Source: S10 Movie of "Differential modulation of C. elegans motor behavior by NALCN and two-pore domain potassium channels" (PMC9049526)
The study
The authors use genetics in the nematode C. elegans to ask how two-pore domain potassium ("leak") channels, encoded by twk genes, and the NALCN sodium leak channel affect body posture and locomotion. They make single and double mutants and score body curvature (amplitude divided by period of the body wave) and touch-triggered forward and backward body bends.

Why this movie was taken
It is one of a set of example movies of wild type, single and double mutants. It shows a twk-2(lf); twk-40(lf) double mutant (loss of function in both channel genes), labelled "Forward". In the paper's assays, young adults are on an NGM agar plate with a thin bacterial lawn, and forward movement is triggered by gently touching the tail with a worm pick; whether the touch falls within this clip is not stated. Single panel, no fluorescent marker described; no clock or scale bar, and frame interval and magnification are not given.

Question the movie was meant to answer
What are the body curvature and forward locomotion of an animal lacking both twk-2 and twk-40 function?

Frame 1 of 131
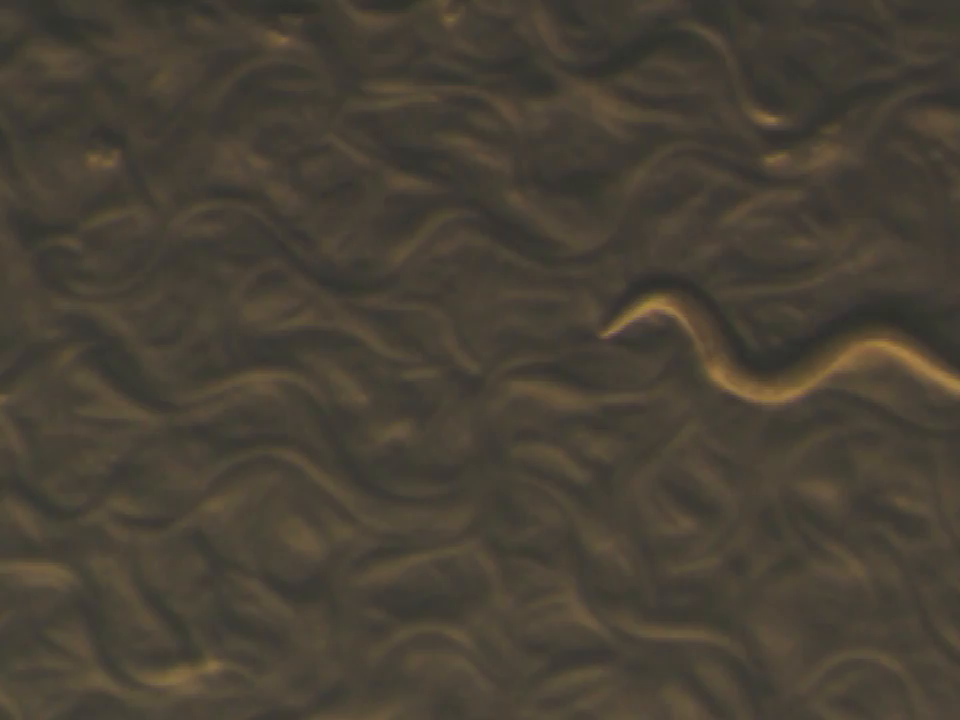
This *C. elegans* double mutant lacks two potassium leak channels, TWK-2 and TWK-40, and the question is how their loss changes the body wave. Normally a worm crawls on its side by alternating contraction of dorsal and ventral body-wall muscle. Cholinergic motor neurons excite one side while GABAergic neurons relax the other, and command interneurons choose the direction: AVB and PVC with B-type motor neurons for forward, AVA with A-type for backward. Potassium leak holds these cells near rest, whereas the NALCN sodium leak depolarises them. Losing potassium leak should therefore make the circuit more excitable and could deepen bends, though the two mutations need not simply add.

The animal is posed in a propagating-type waveform rather than limp or coiled: opposed bends alternate along the visible body, so dorsal and ventral muscles are contracting out of phase. The bend nearest the tapered end is steep and the next ones broader. Whether that end is head or tail cannot be told from its taper alone, and the other end lies outside the view, so neither direction nor whole-body curvature can be judged yet. Sinuous grooves in the lawn record earlier crawling, possibly by this worm or others. A single frame cannot show whether the wave is moving.

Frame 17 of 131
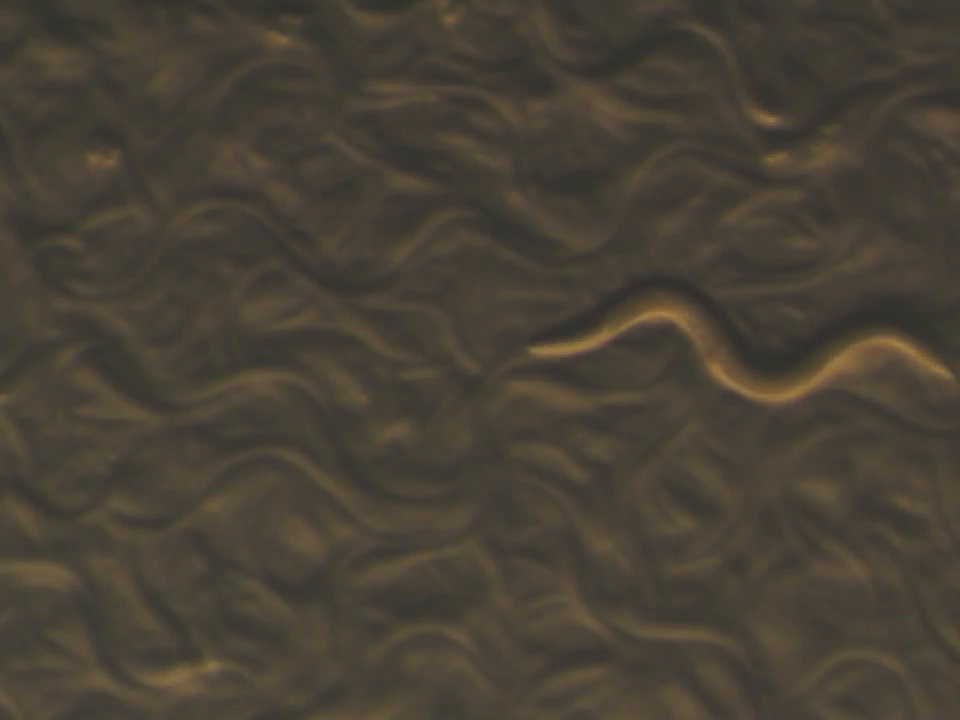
The worm is crawling forward with its narrow end leading, and the opposite tip has just come into view behind it. Since the clip is labelled forward and this end leads, it is most likely the head. The first four frames are an identical still, so they say nothing about how the animal started; once they pass, the head gains ground at a fairly steady rate.

The body slides through bends that stay almost fixed on the agar, so each bend passes backward along the animal as it advances. This is low-slip undulation, in which body-wall muscle pushes against the groove. The head has eased out of its steep bend and turned the opposite way, starting the next half-wave. From other work, B-type motor neurons sense the curvature of the segment ahead and couple anterior bends to posterior ones during forward movement [PMC8560089], with AVB supporting forward drive.

Losing both potassium channels has therefore not abolished alternation or propagation here. The bends are clear but open rather than coiled; whether they are deeper than normal needs the wild-type movie.

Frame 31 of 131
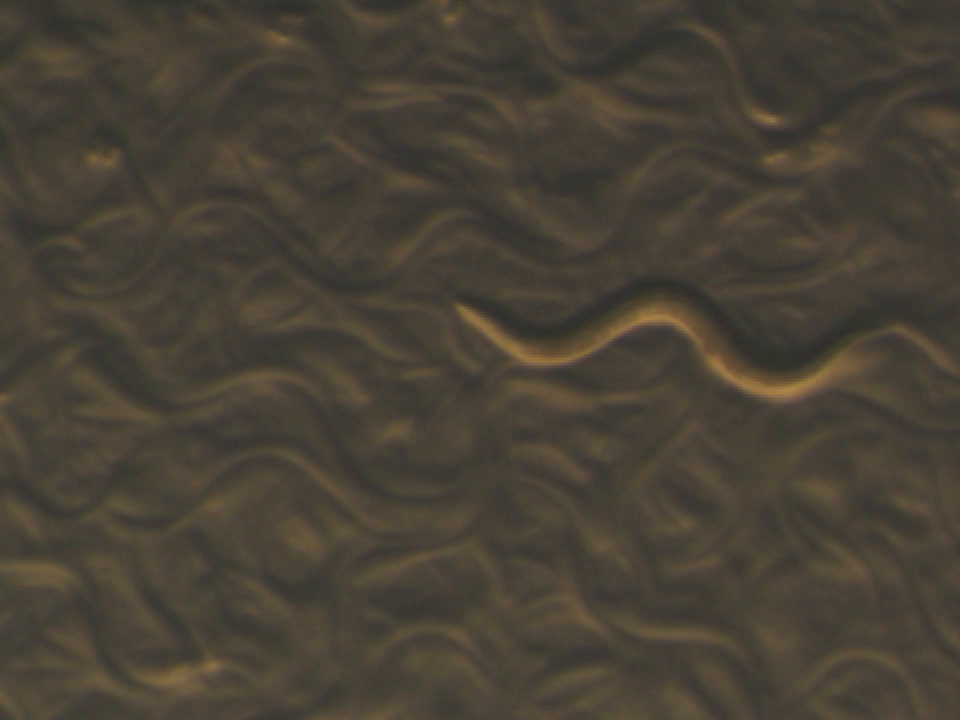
The double mutant keeps crawling forward at a fairly even pace, and its head builds a new half-wave. Contraction on one side of the neck turns the snout, which was roughly level, out of its previous line, completing a bend opposite to the one behind it. The crest and trough behind it hardly move on the agar while the body slides through them, so each bend shifts tailward relative to the animal.

The tail follows the same path and draws out toward the rearmost bend, leaving only a thin curved groove; it has moved about a seventh of a body length. This supports low-slip crawling and the head assignment. Head bending and tailward propagation therefore remain coordinated without TWK-2 and TWK-40, probably through the B-type motor neurons.

With the whole body in view, nearly two waves (about 1.8) fit along it. The crest-to-trough height is a little under a third of a wavelength, so these bends are not extreme, though wild type is still needed for comparison.

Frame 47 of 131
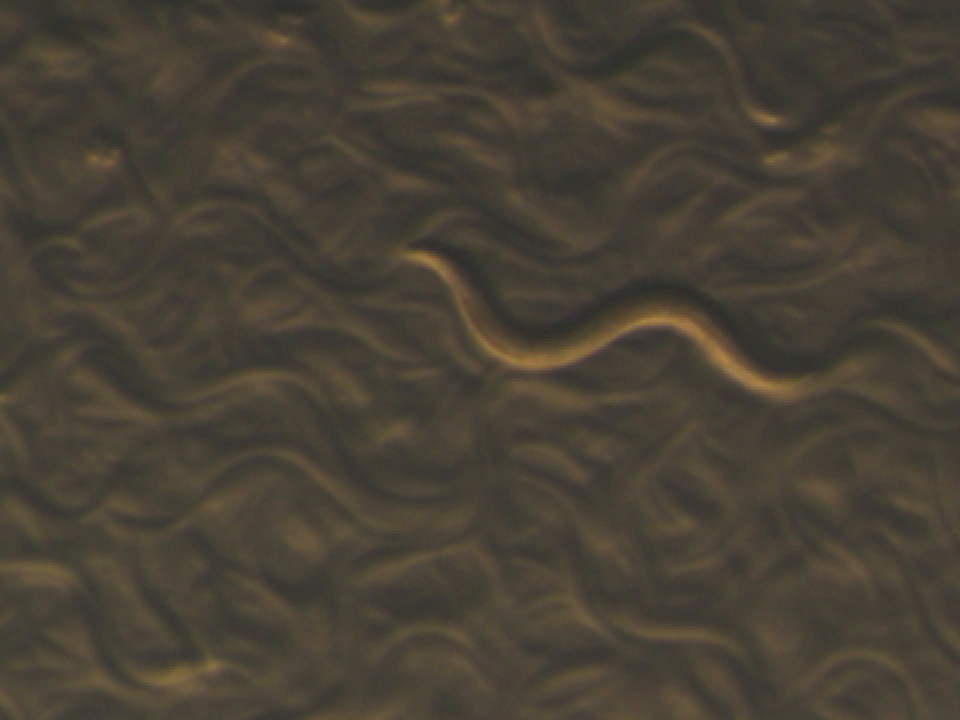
The double mutant completes one deep head bend and starts the opposite one while still moving forward. Neck muscle on one side contracts further, swinging the snout steeply away from the line of travel, so the tip first moves mostly sideways. The body does not pause meanwhile: the tail keeps drawing out at a steady rate, about a sixth to a fifth of a body length in all. The swing is steepest near frames 38 to 42; the tip is already easing back by frame 44 and has curled nearly level by the current frame. Alternating drive from head motor neurons such as SMD and RMD probably produces this switch; in other work SMDD neurons both sense neck stretch and drive head bending [PMC6010301].

The crest and trough farther back stay nearly fixed on the agar while the tail leaves the rear crest behind, so tailward propagation with little slip continues without TWK-2 and TWK-40.

The newest limb looks steep, but much of that comes from the tilt of the animal's line of travel. Measured across the local axis, the finished bends behind it are all a little under a third of a wavelength high, so there is no clear sign of one exaggerated bend. No reversal or touch is visible.

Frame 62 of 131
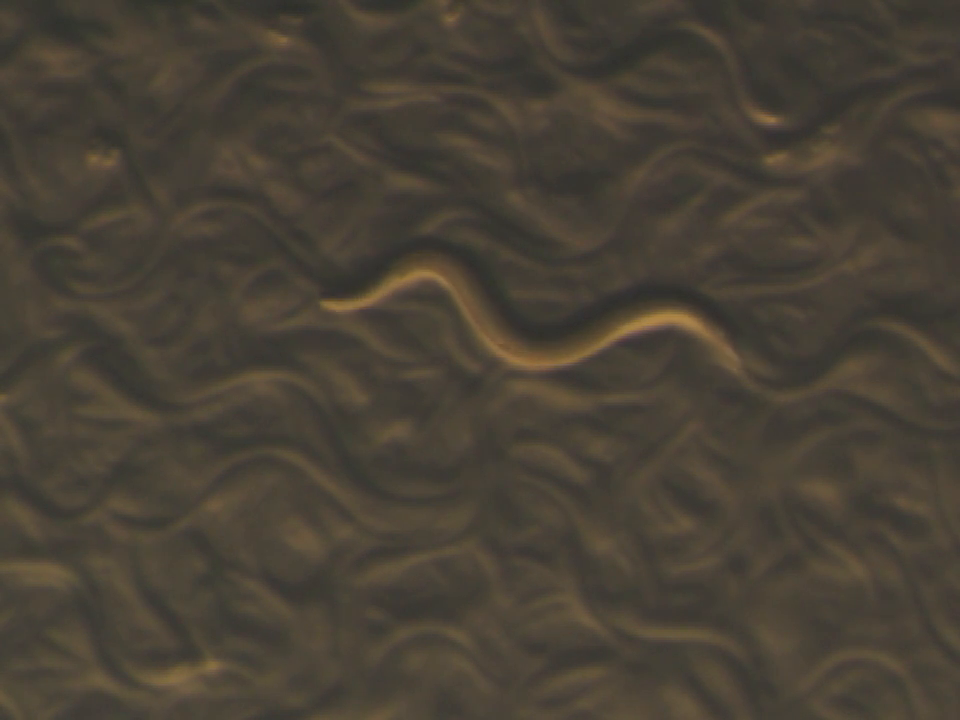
The double mutant turns its deep head bend into a travelling body bend and begins the next half-wave. Neck muscle on the side opposite the earlier swing contracts, so the snout curls over quickly until about frame 55. That turn then eases, and the head levels out with its tip tilting slightly the other way by the current frame, as the animal gains ground. This is probably alternating head motor drive handing curvature to B-type motor neurons through stretch feedback.

The new crest now lies behind the head and barely shifts on the agar, as do the trough and crest behind it. The tail leaves the rearmost trough along the same track, having moved about a sixth of a body length, so drive remains forward with little slip.

The new crest keeps its depth as the body passes through it. Its two limbs differ in steepness largely because the animal's line of travel is tilted, so this is not yet evidence that one bend is deeper than another.

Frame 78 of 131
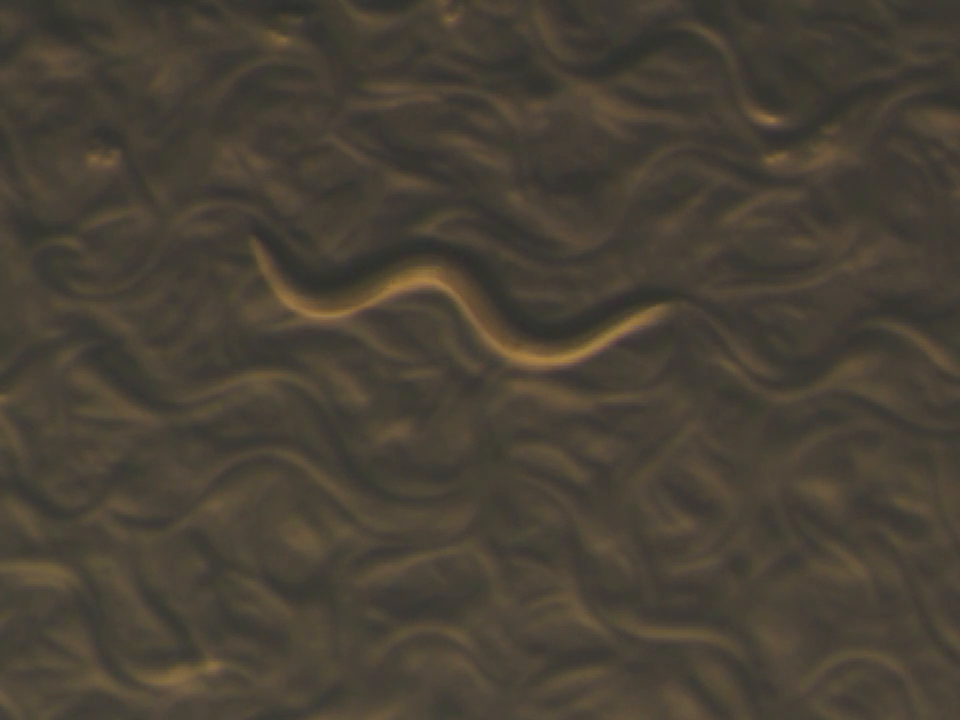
The double mutant builds its next half-wave by contracting the neck muscle opposite the one used in the previous curl. The head was nearly level at frame 62; the snout begins to turn by about frame 67 and steepens strongly by about frame 76, staying steep now. This is the same side that made the earlier deep swing, and the snout passed through this phase about 45 to 48 frames before, so head drive has alternated through about one cycle, probably through head motor neurons. The peak of the present swing is not yet reached or not yet clear.

The crest and trough behind stay put on the agar while the tail leaves the rear crest, advancing about a sixth to a fifth of a body length. Forward propagation with little slip therefore persists.

Steep and shallow limbs alternate along the worm because its travel axis is tilted. Measured across that axis, crest-to-trough height is close to 0.3 of a wavelength for each finished bend, so bending is fairly regular. Only wild type can show whether that is exaggerated.

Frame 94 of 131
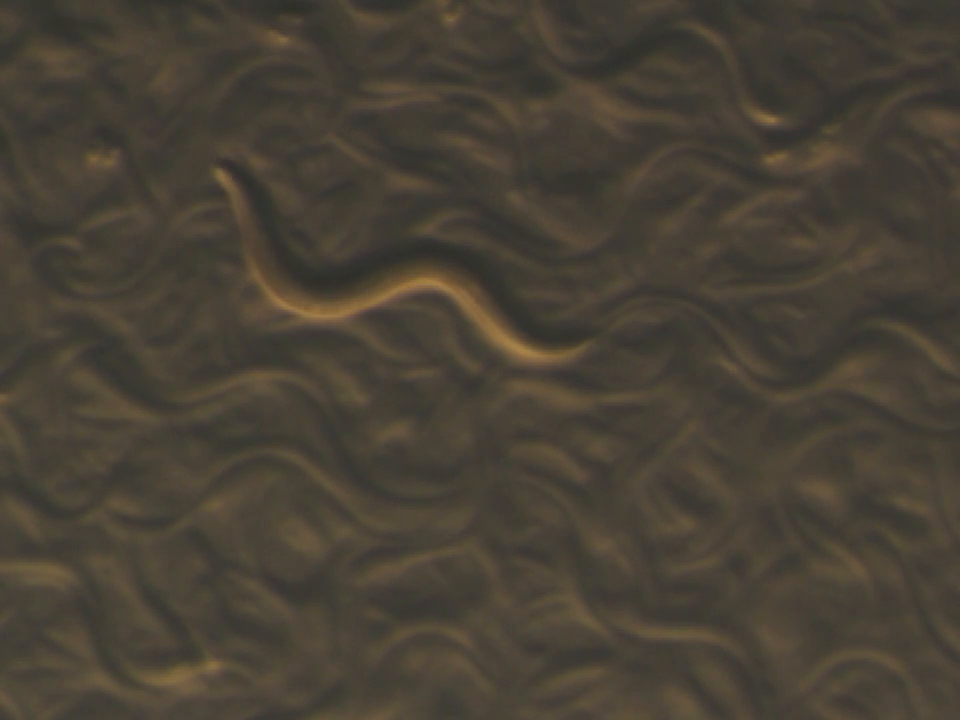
The double mutant finishes the head swing that was building at frame 78 and starts the opposite one. Contraction on the same side of the neck keeps the snout steep, at roughly 60 degrees to the body's line of travel, until about frame 91, when the tip moves mostly sideways. By the current frame the tip has tilted back the other way. This steepest phase, near frames 88 to 91, comes about 50 frames after the matching one near frame 40, so the head cycle closes here. Head motor neurons probably set this alternation. The head has also stayed turned to this side longer than in the previous swing.

The trough and crest behind hold their places while the tail draws out only about a seventh of a body length, the smallest gain of any recent interval of this length. Forward drive thus eases while the head is held to one side, but propagation with little slip persists.

The new front limb is long and steep, but the bend it belongs to is not finished, so its depth cannot yet be compared with those behind. Steering is a likely cause of the prolonged swing, though stronger head drive remains possible.

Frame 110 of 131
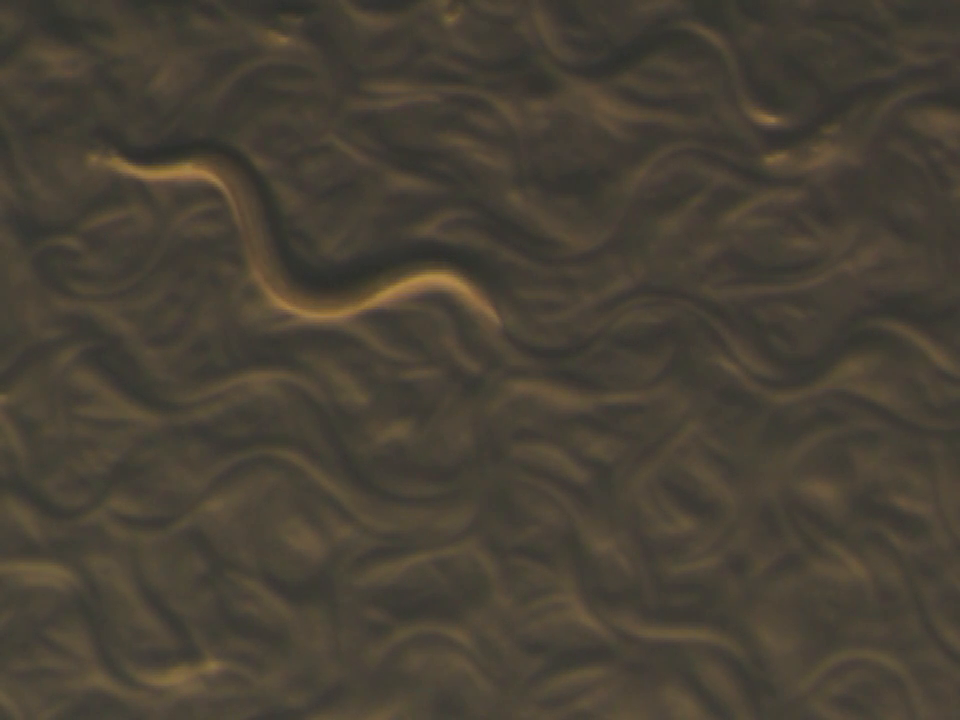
The double mutant converts its head swing into a new body bend and begins the next half-wave. The snout is still steep until about frame 99, then neck muscle on the opposite side curls it nearly level by about frame 102. This back-swing is weak: the tip barely passes level, whereas the previous one carried it well beyond, to about frame 55. The turn then eases, and by now the tip appears to tilt slightly back, though it meets a speck on the lawn there that may account for part of this. The curl-back comes about 54 frames after the last one and the re-levelling about 48, so the head rhythm varies modestly, with head motor neurons probably setting it.

The new crest, the trough and the older crest stay nearly fixed as the tail leaves the rearmost trough, advancing a fifth to a quarter of a body length, faster than in the previous interval. Forward drive with little slip therefore persists.

Measured across the tilted local axis, the front wave is about a third of a wavelength high, against a little under 0.3 for the one behind. The difference is modest. A long swing to one side followed by a weak one to the other turns the path, which fits steering; wild type must show whether either depth is exaggerated.

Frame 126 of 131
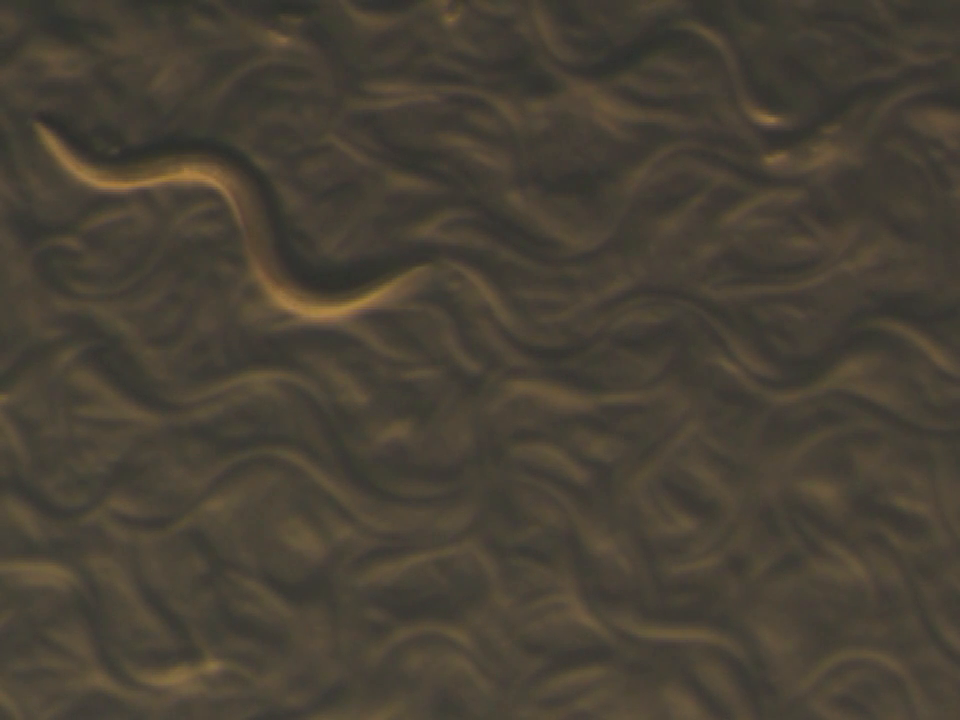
The double mutant builds another half-wave at the head without leaving forward drive. The snout is almost level until about frame 115, then neck muscle contracts on the side used near frame 78, and the tip steepens until about frame 122 and then holds roughly that angle through the current frame. The same phase came about 48 frames earlier, supporting the rhythm proposed before; it cannot yet be said whether this is the peak.

The crest and trough behind hold their places while the tail slides up to the older crest, about a sixth to a fifth of a body length, so low-slip propagation continues. The head passes the speck without reversing. TWK-40 is thought to restrain the backward command neuron AVA, so losing it might favour reversals, yet none appears here.

Across the tilted axis, the trough in the front half remains about a third of a wavelength high, while the newer crest ahead of it is nearer a quarter. The bends are clear and persistent, but calling them exaggerated still needs wild type.

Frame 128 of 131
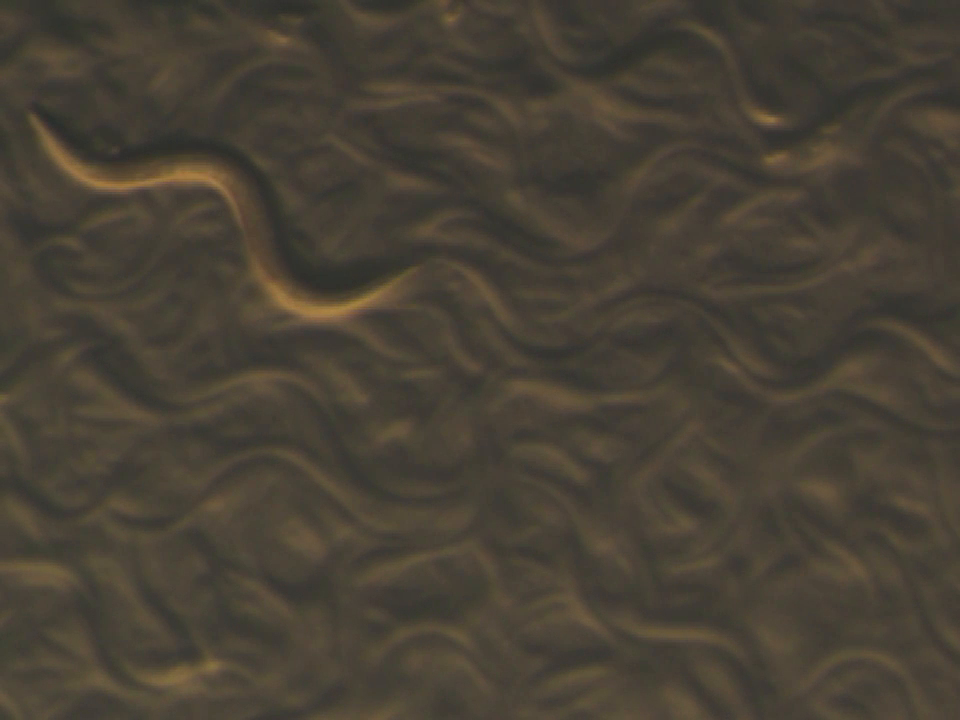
The double mutant holds the head bend begun near frame 115, on the same side of the neck and without leaving forward drive. Over these two frames the snout tip moves a little farther along about the line the head was already pointing, so the neck stays bent while the body slides forward; any added curvature is too small to be sure of. Head motor neurons probably keep that side active, and the switch to the other side has not come. The two earlier swings to this side were steepest near frames 40 and 90, so a switch in the next cycle phase would fit the rhythm.

The crest and trough behind keep their places and depth on the agar as the tail draws in by only a few percent of body length, roughly matching the tip's advance. Thrust is therefore still transmitted with little slip. The interval is too short to add anything on whether these bends are exaggerated.

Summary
A worm crawls by bending its head from side to side and passing each bend tailward, so that body-wall muscle pushes against the agar. From other work, head motor neurons such as SMD probably help start the bends [PMC6010301], and AVB with B-type motor neurons carries them backward, B-type cells coupling each bend to the one ahead [PMC8560089]. TWK potassium leak normally limits excitability, while NALCN promotes it.

This double mutant crawls forward throughout without a visible reversal; the first four and last five frames are repeated stills, so they show neither a slow start nor a stop. The head swings toward one side, steepest near frame 40, curls back to an extreme near frame 55, and swings again, steepest near frames 88 to 91. It levels by about frame 102, and a third swing begins near frame 115 and is still held at the end. Matching phases recur every 44 to 54 frames, and the worm covers about half a body length, close to one wavelength, per cycle. Crests and troughs stay nearly fixed on the agar while the body slides through them, so propagation has little slip. Loss of both channels does not abolish alternation or forward drive.

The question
Forward locomotion is clear: the head leads and bends propagate tailward throughout. About 1.8 waves fit along the body. Measured across the local axis, crest-to-trough height is 0.26 to 0.34 of a wavelength over six successive bends. The paper's wild-type forward example, measured the same way, gives about 0.27 to 0.39, so this double mutant's bends are not visibly deeper than normal. The twk-40(lf) example bends far more deeply (about 0.4 to more than 1, partly in a sharp turn), and the twk-2(lf) example also looks deeper (about 0.5). In these clips, therefore, losing both channels does not add up to a more exaggerated posture; the double mutant looks close to wild type, as if loss of TWK-2 offsets the deep bending seen without TWK-40. That is one animal per genotype on differing lawns, so it is a suggestion and not a population result. One clip cannot give touch-triggered bend counts, and with no clock there is no absolute speed.

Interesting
1. The path turns by about 20 degrees toward one side while wavelength changes little. The swings to that side stay large and the second lasts longer, while the opposite swing shrinks from about 40 degrees past the line of travel to under 10. This could be ordinary steering, or a dorsal-ventral imbalance in neck drive. Confidence is high for the turn and the unequal swings and low for the cause. Long tracks of many worms, scored for dorsal or ventral side, would test it.

2. Between frames 31 and 78, about one head cycle, the worm advances nearly one wavelength, and its bends keep their shape as the body passes through. Mechanical coupling to the groove and stretch feedback in B-type neurons could both contribute. Confidence is high for low slip and moderate for the mechanism. Crawling on groove-free agar or silencing B-type neurons would help separate them.

3. The double mutant lacks the deep bends of the twk-40(lf) example. TWK-2 loss might suppress them, for instance if the two channels act in opposing cells or together, or the clips may simply differ by animal and lawn. Confidence is moderate for the difference and low for the cause. Curvature scored in many animals of all four genotypes, and restoring TWK-2 or TWK-40 in chosen neurons, would test it.

